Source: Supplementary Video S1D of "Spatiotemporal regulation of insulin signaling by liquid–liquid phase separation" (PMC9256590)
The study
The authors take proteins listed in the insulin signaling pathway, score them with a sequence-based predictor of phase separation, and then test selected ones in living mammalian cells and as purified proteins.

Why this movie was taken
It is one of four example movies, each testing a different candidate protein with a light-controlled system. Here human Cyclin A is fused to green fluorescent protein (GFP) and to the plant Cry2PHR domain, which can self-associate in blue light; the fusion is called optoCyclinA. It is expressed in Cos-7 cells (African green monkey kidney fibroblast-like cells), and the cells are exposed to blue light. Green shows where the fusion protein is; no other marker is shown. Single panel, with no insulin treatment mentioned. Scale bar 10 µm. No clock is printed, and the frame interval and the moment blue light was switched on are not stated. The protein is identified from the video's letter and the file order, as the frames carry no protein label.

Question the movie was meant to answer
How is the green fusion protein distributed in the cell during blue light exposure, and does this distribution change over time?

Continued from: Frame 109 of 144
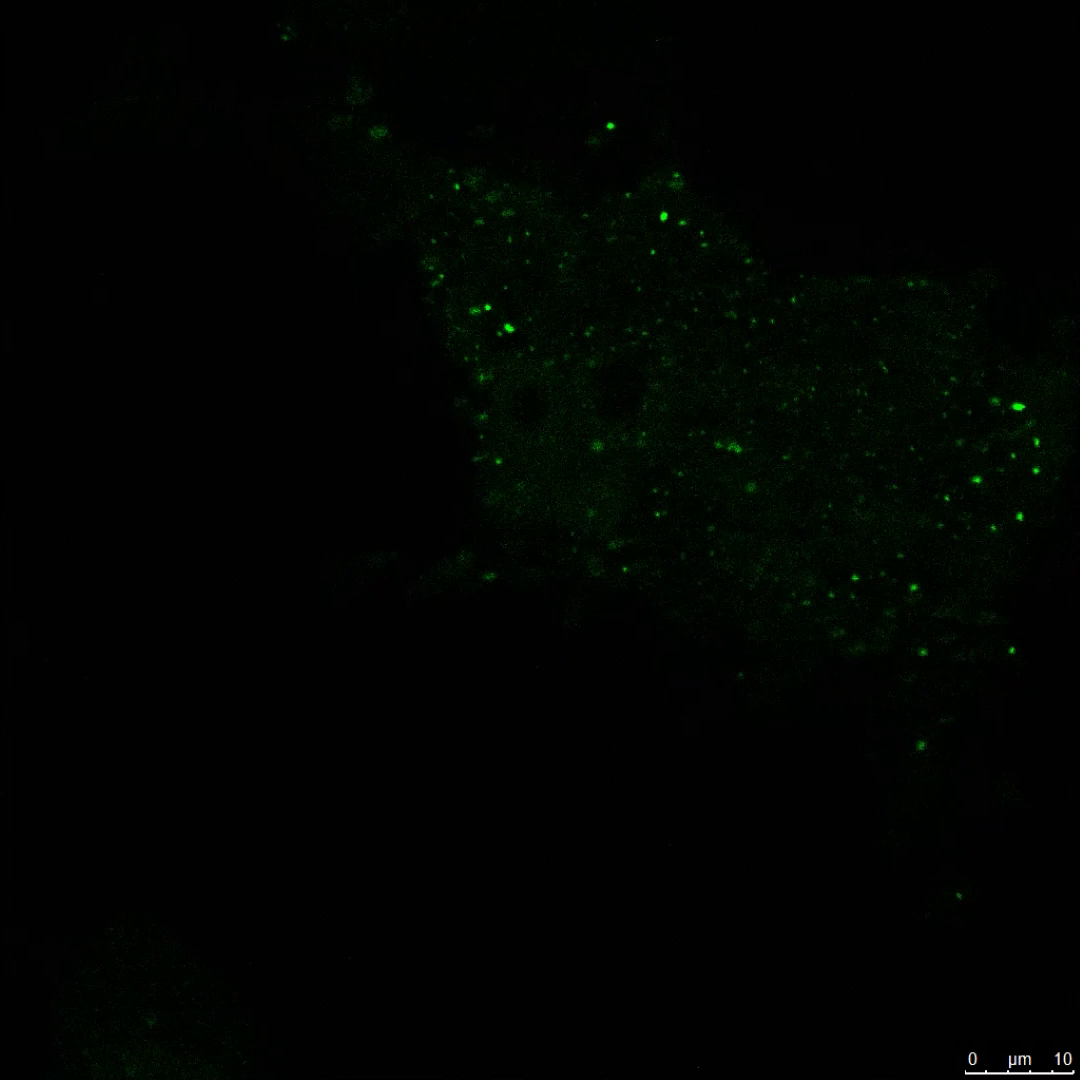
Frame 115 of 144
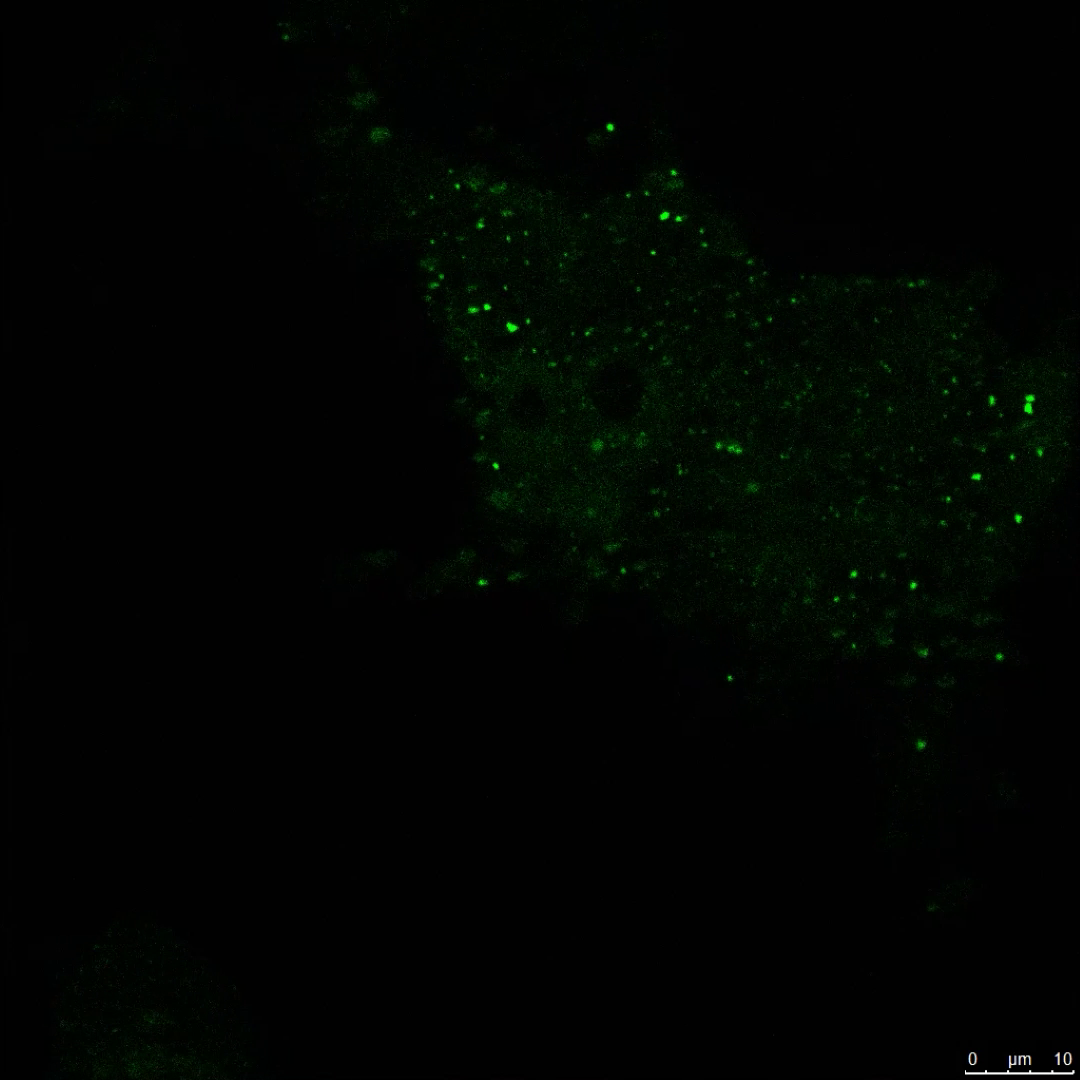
The bright body at the far margin is probably at least two touching units rather than one liquid droplet. It is elongated along one axis at first, turns to lie roughly at right angles to that, then resolves into two abutting lobes while shifting about 1 µm. A fluid condensate would be expected to round up, so tethered vesicles or gel-like clusters of the fusion fit better, although a fission cannot be excluded. The broadening I noted earlier may therefore partly reflect a second body beside the first, not only added protein.

Its hazy inner neighbour becomes compact and bright, and the large upper-margin punctum and its companion draw slightly closer but stay distinct.

By the end, many small puncta across the cell look brighter, but so does the dispersed pool, which makes the round exclusions stand out. Light-driven condensation should draw protein from that pool, so a shared rise more likely reflects focus or detection. The interior patches remain anchored.

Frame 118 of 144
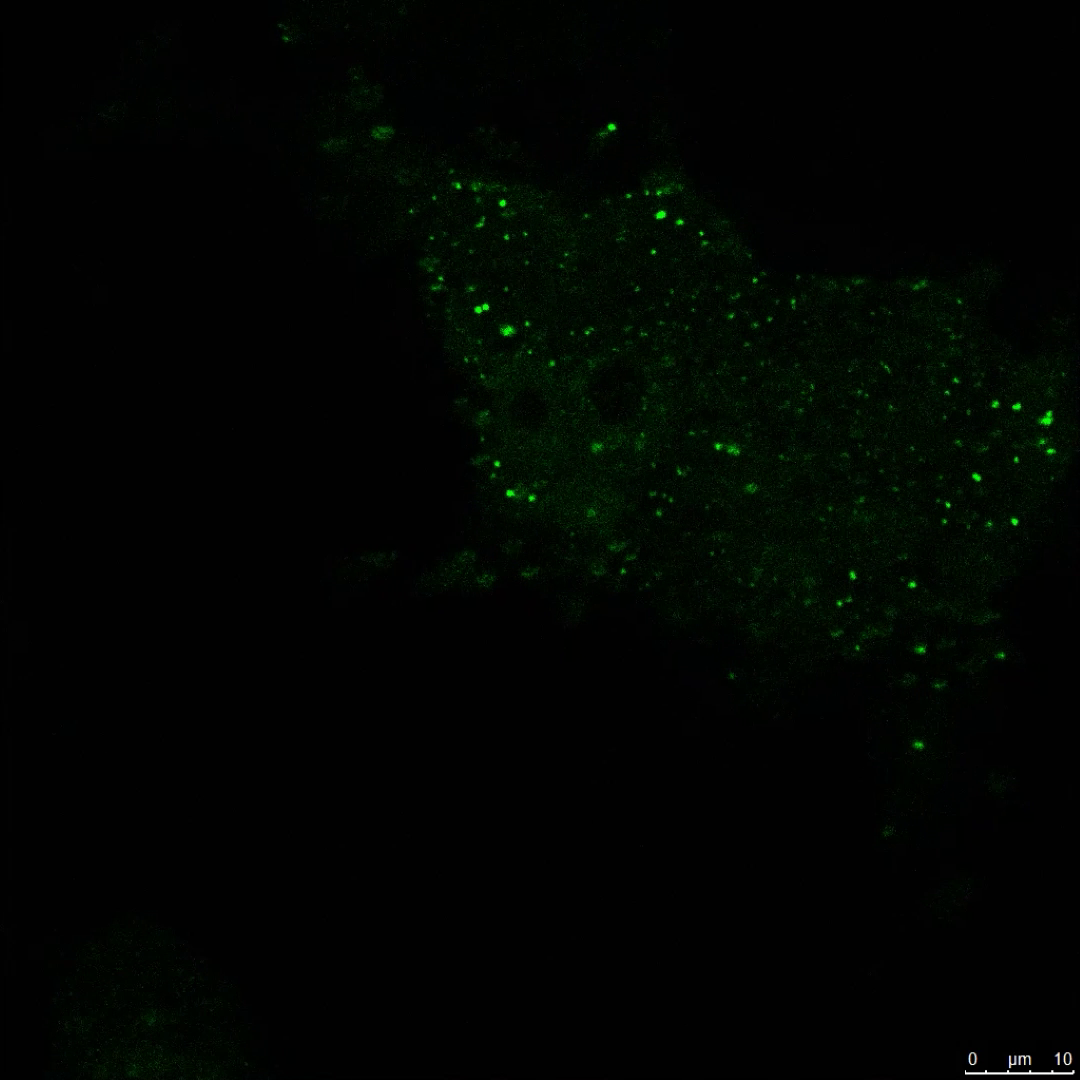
The two-lobed body at the far margin probably consists of separable units. In one recorded step it is replaced by a compact punctum about 1 µm inward and a larger, still irregular body about 2 µm outward, roughly 3 µm apart. That supports touching, tethered vesicles or gel-like clusters of the fusion over a single droplet, although the path between is not recorded and the inward punctum could be a different body arriving.

Near the left margin, a pair of puncta closes from about 1.2 to 0.7 µm but stays distinct, whereas the upper-margin pair moves apart from about 1.3 to 1.9 µm, so proximity alone does not lead to fusion here.

Two sharp puncta appear in the lower-left lobe where there was mostly haze, while a bright spot about 9 µm below, at the cell's thin edge, gives way to haze. Clustering and dispersal of light-activated Cry2PHR, or bodies crossing the focal plane, could explain both. The dispersed pool brightens further, and so does the separate neighbouring cell, so the general brightening since the previous note is probably detection or focus rather than added fusion in puncta. The interior patches hold.

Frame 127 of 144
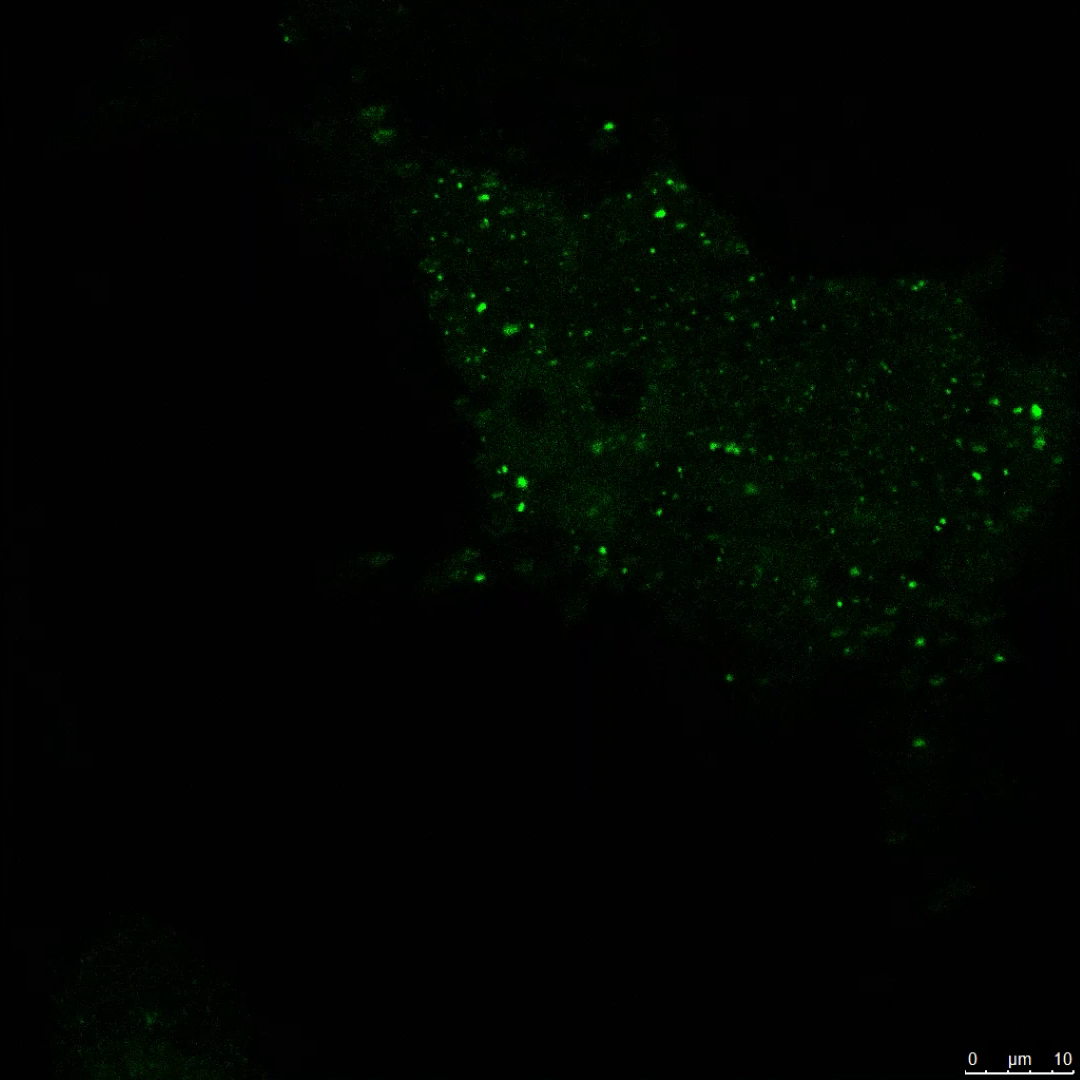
The fusion protein gives its first traceable candidate for coalescence: near the left margin, the closing pair first touches, then appears as one slightly elongated body by mid-interval and stays single. This weakens my earlier statement that close approach does not lead to fusion here. However, the body does not become clearly larger or round, so overlapping vesicles, or one leaving focus, remain possible.

At the lower-left margin, the bodies regroup into a short row with another punctum below. The row blurs into a hazy patch, then is replaced by one large, compact body, leaving two bright bodies about 2.3 µm apart. Light-activated Cry2PHR clusters could be compacting there, but a vesicle group turning through focus would look alike.

The outer far-margin body moves about 1 µm inward and becomes more compact, while a bright punctum farther down that margin disappears. The dispersed pool persists, so these remain local rearrangements.

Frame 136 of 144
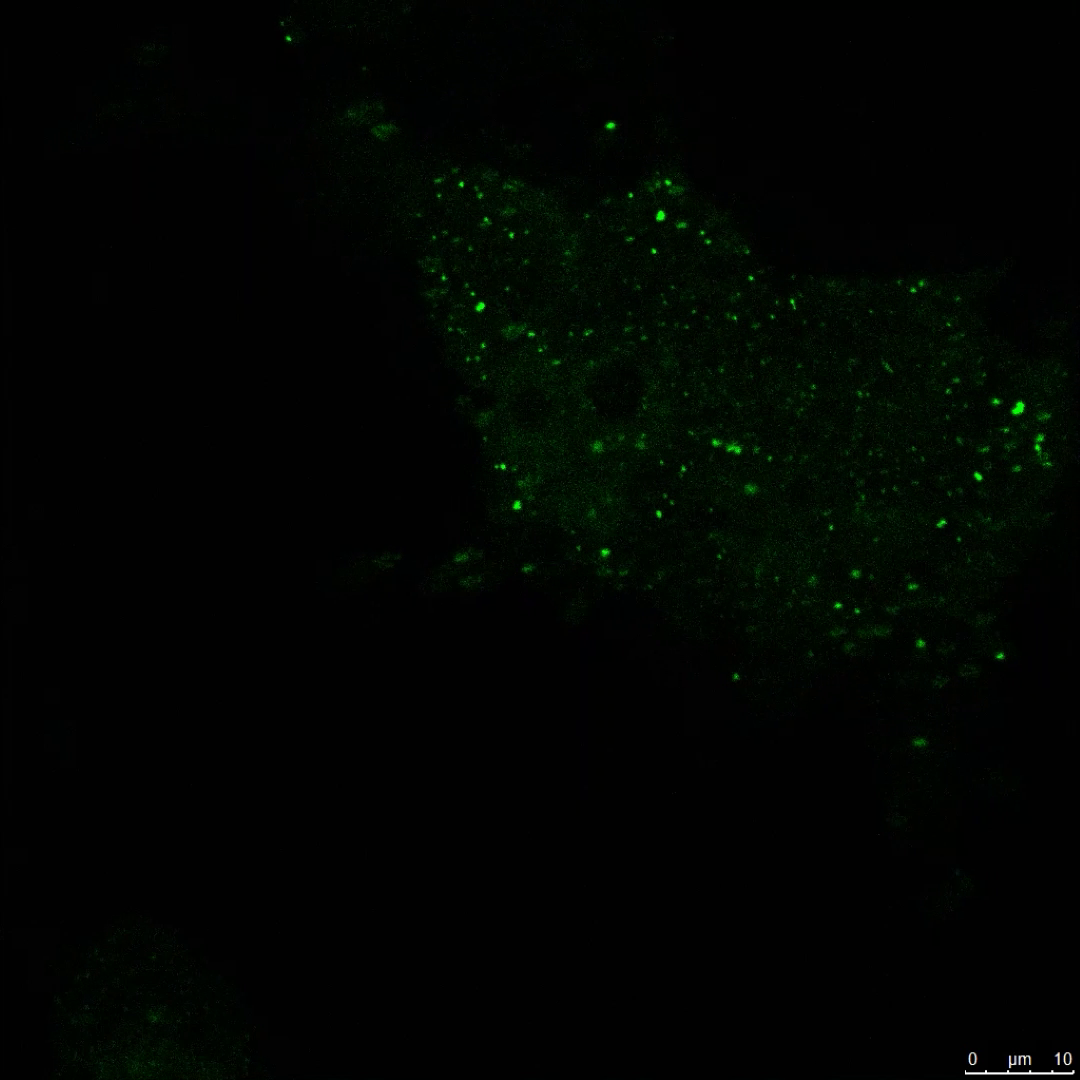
The fusion protein's bodies meet in pairs here, but contact does not produce round droplets. At the far margin the large outer body moves about 1.5–2 µm inward and reaches its smaller neighbour. The two touch, reorient, and end as one bright, still lobed body. A freely flowing condensate would be expected to round up, so tethered vesicles or slow-relaxing, gel-like Cry2PHR assemblies still fit better.

Farther down that side, two puncta about 0.7 µm apart become one slightly elongated body early on and stay joined, giving a second coalescence candidate; the single body at the left margin also persists. Overlap of vesicles could explain both.

The large compact body I described at the lower-left margin was short-lived: it loses its bright core to haze by mid-interval, while the punctum below remains. Dispersal or loss of focus is possible. The interior patches stay anchored and the dispersed pool shows no clear depletion, so contacts remain local, without cell-wide condensation.

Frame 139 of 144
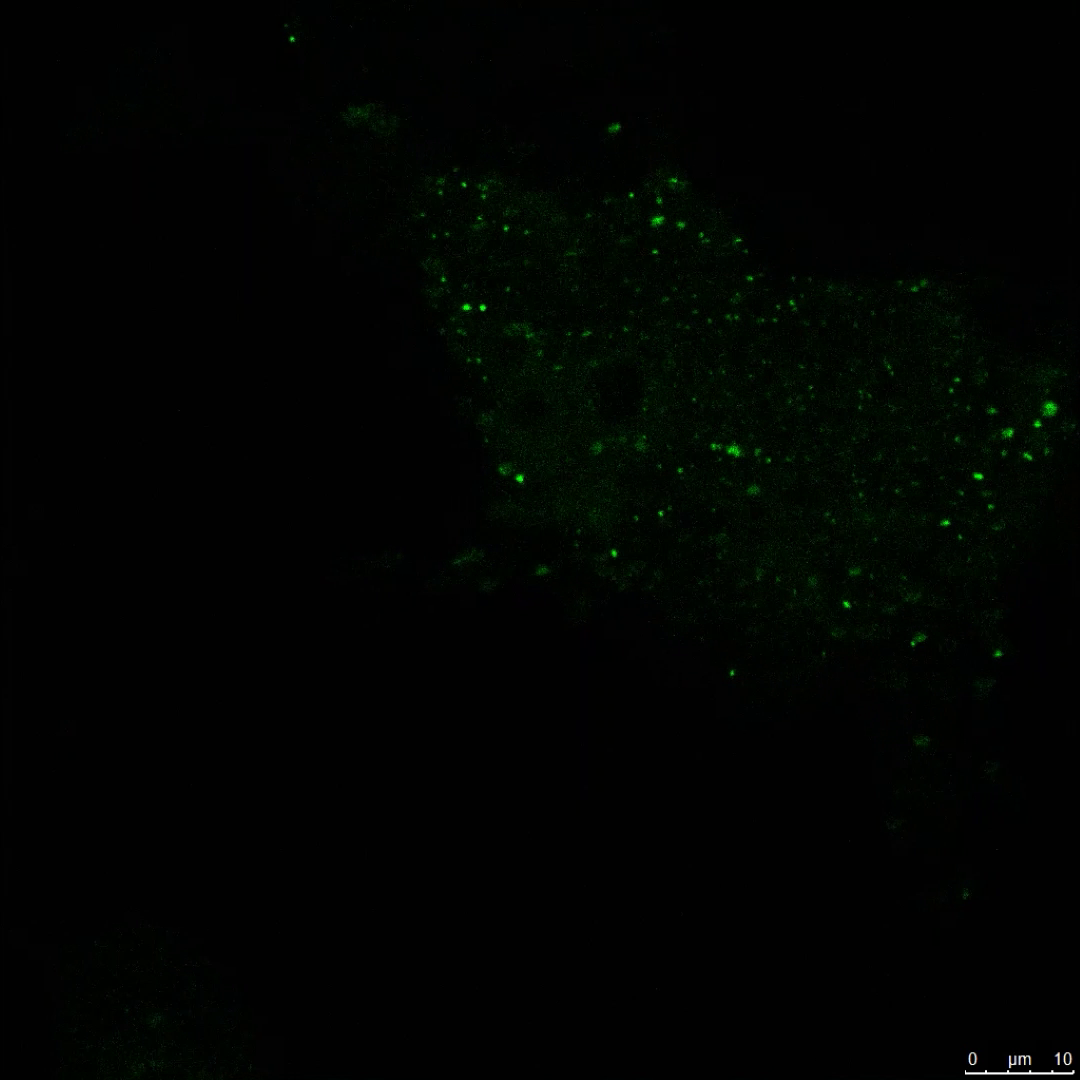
The fusion protein's large bodies appear rearranged in a single step, which is compatible with touching, separable units but does not prove separation. At the far margin, the bright lobed body is replaced by a large, fuzzy body about 3 µm outward and a smaller one about 2.5 µm farther down and inward. Its lobes may have parted, or neighbours may have moved in.

At the left margin, the single body gives way to two compact puncta about 1.5 µm apart. A smaller neighbouring punctum that had sat within 2 µm vanishes in the same step, so it may be the second member rather than half of a separated pair. My first coalescence candidate is therefore unresolved: overlap, temporary adhesion and a newly arrived partner all fit. The elongated body farther down the far side remains single, so that candidate survives.

The interior patches keep their positions, and the large upper-margin body becomes dimmer and less compact. The dispersed pool drops abruptly by about a quarter, and the separate neighbouring cell dims even more. Bleaching would be gradual and recruitment would not dim another cell, so a focus or detection step, perhaps with a gap, is more likely. Small interior puncta nevertheless stand out from the pool in slightly greater number.

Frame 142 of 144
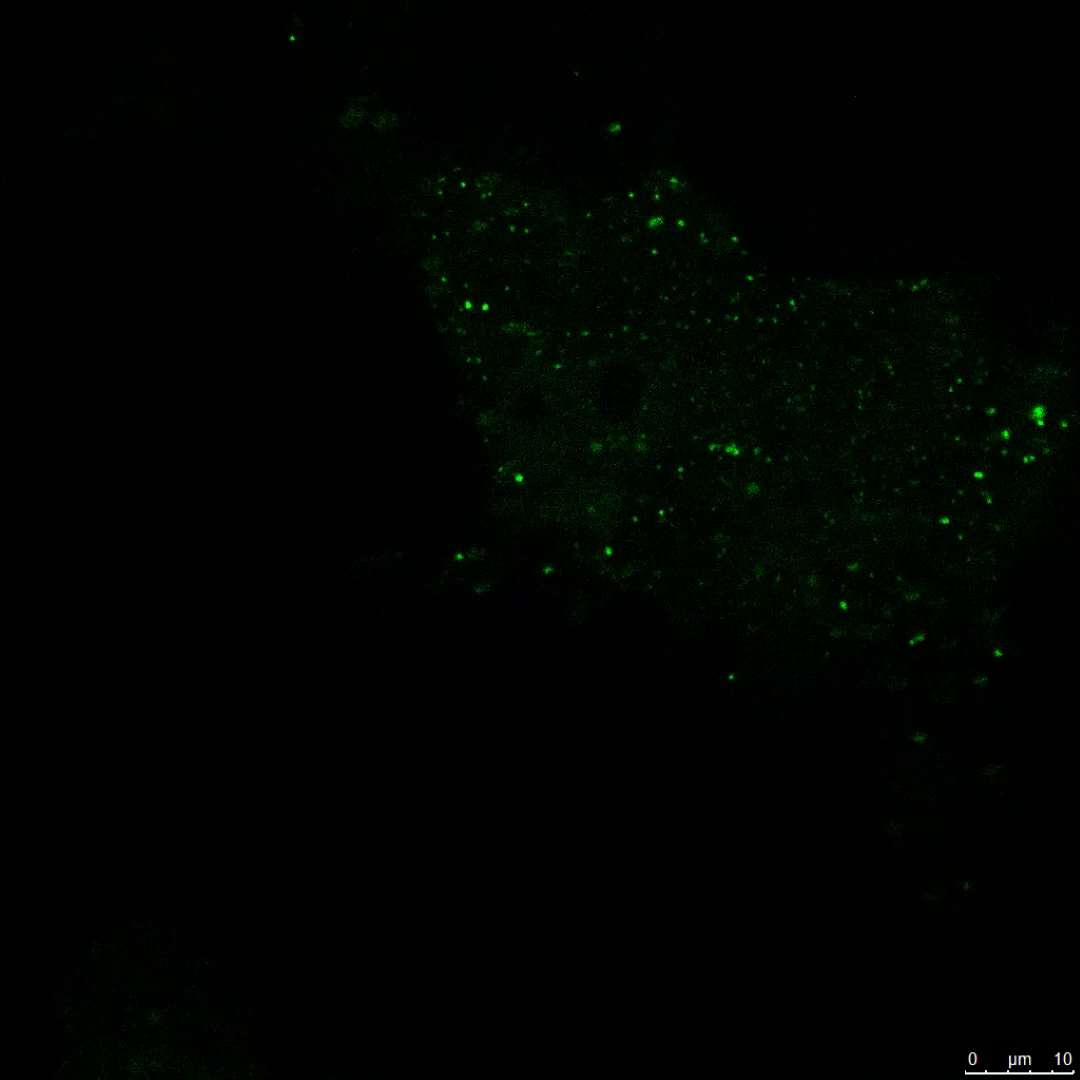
The fusion protein's bodies keep making contact without merging. At the far margin, the large fuzzy body now lies about 1 µm inward, against a smaller punctum that barely shifts, and the two remain distinguishable. The larger one is probably the moving partner, carried or diffusing on a tether, which again fits adhering vesicles or gel-like Cry2PHR clusters better than fluid droplets. Its inner neighbour tightens, and a small punctum appears just outside it, by arrival or by entering focus.

The left-margin pair stays about 1.6 µm apart. The upper-margin body becomes more elongated rather than rounding up, while the joined body farther down the far side remains single. At the lower-left edge, a compact punctum reappears beside the haze.

The interior patches hold, and the dispersed pool is within about a tenth of its starting level. Against that similar background, about 193 puncta now stand clear of the pool, twice the number at the start, and the interior has more than three times as many. Their typical width, near 0.5 µm, and height above the pool are unchanged. OptoCyclinA has thus gained many small puncta progressively, while its large bodies turn over and move; the unstated light onset leaves the cause untested.

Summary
OptoCyclinA couples Cyclin A, normally a CDK1/CDK2 activator, to GFP and to Cry2PHR, whose blue-light self-association raises the fusion's valency. Weak Cyclin A contacts could then tip it into condensation. Times are frame numbers only; the file holds 48 recorded images, each shown for three frames.

At frame 1 the Cos-7 cell already holds a dispersed pool plus about 95 puncta that stand clearly above it. The number then climbs gradually, to about 152 by frame 73 and 193 by frame 142, and from 21 to 72 in the cell interior. Typical width (about 0.5 µm) and height relative to the pool stay constant, so the cell gains puncta rather than growing large condensates. The share of signal in puncta roughly doubles, from about 12 to 24%, yet the pool ends close to its starting level.

Large bodies near the margins behave differently: they move, brighten, fade and touch, often staying lobed. Adhering vesicles or gel-like clusters fit this better than fluid droplets. Some apparent separations fall in single steps and cannot be traced. A separate neighbouring cell brightens abruptly by frame 91 and again by 115–118, then dims by 139, so those steps are probably focus or detection, not condensation.

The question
Partly answered. The fusion protein is distributed as a dispersed pool with many small, mostly submicrometre puncta and a few larger bodies, mostly near the margins. The distribution changes over time: the number of puncta about doubles, mostly between the abrupt steps, while most of the signal stays dispersed. This is compatible with light-driven clustering but does not establish it. Puncta exist at frame 1, light onset is unstated, and there is no dark period, Cry2PHR-GFP control or membrane marker. Slow focus creep could contribute, although puncta width does not change. The movie therefore cannot show that light, or Cyclin A itself, causes the gain.

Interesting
1. The small interior puncta are nearly stationary, typically shifting about 0.1 µm between images, and sites occupied at the end brighten progressively in place. They may nucleate on fixed structures, perhaps membranes: in other COS-7 experiments, recruitment to the endoplasmic reticulum strongly amplifies CRY2 clustering (PMC5601944). Slow movement toward the focal plane is the main alternative. A membrane marker and a z-stack would separate these.

2. The smoother region around the two persistent exclusions (about 3 and 5 µm across) has a pool about 1.4 times brighter and fewer puncta than the rest of the interior. It may be the nucleus, with the exclusions as nucleoli, and Cyclin A2 is nuclear in S phase but both nuclear and cytoplasmic from the S/G2 border in other cells (PMC7812317). However, the bright region continues toward the lower margin, so it could instead be thicker cytoplasm with vacuoles. Confidence is low. A DNA dye and a nucleolar marker would settle it.

3. Interior patches hold position to within about 1 µm from frame 1 to 142, while the largest resolves into a row of two or three spots. They could be lysosomes, other organelles or anchored aggregates. Organelle markers, with untransfected cells to exclude autofluorescence, would separate these; photobleaching recovery would compare their exchange with that of mobile puncta.

4. The lower-left margin draws inward gradually, by roughly 4 µm by frame 109 and 5 µm by the end, while the interior landmarks barely move. This is probably local retraction, from ordinary motility or light stress; the movement is clear and its cause is not. A membrane marker, with low-dose and Cry2PHR-only controls, would test it.

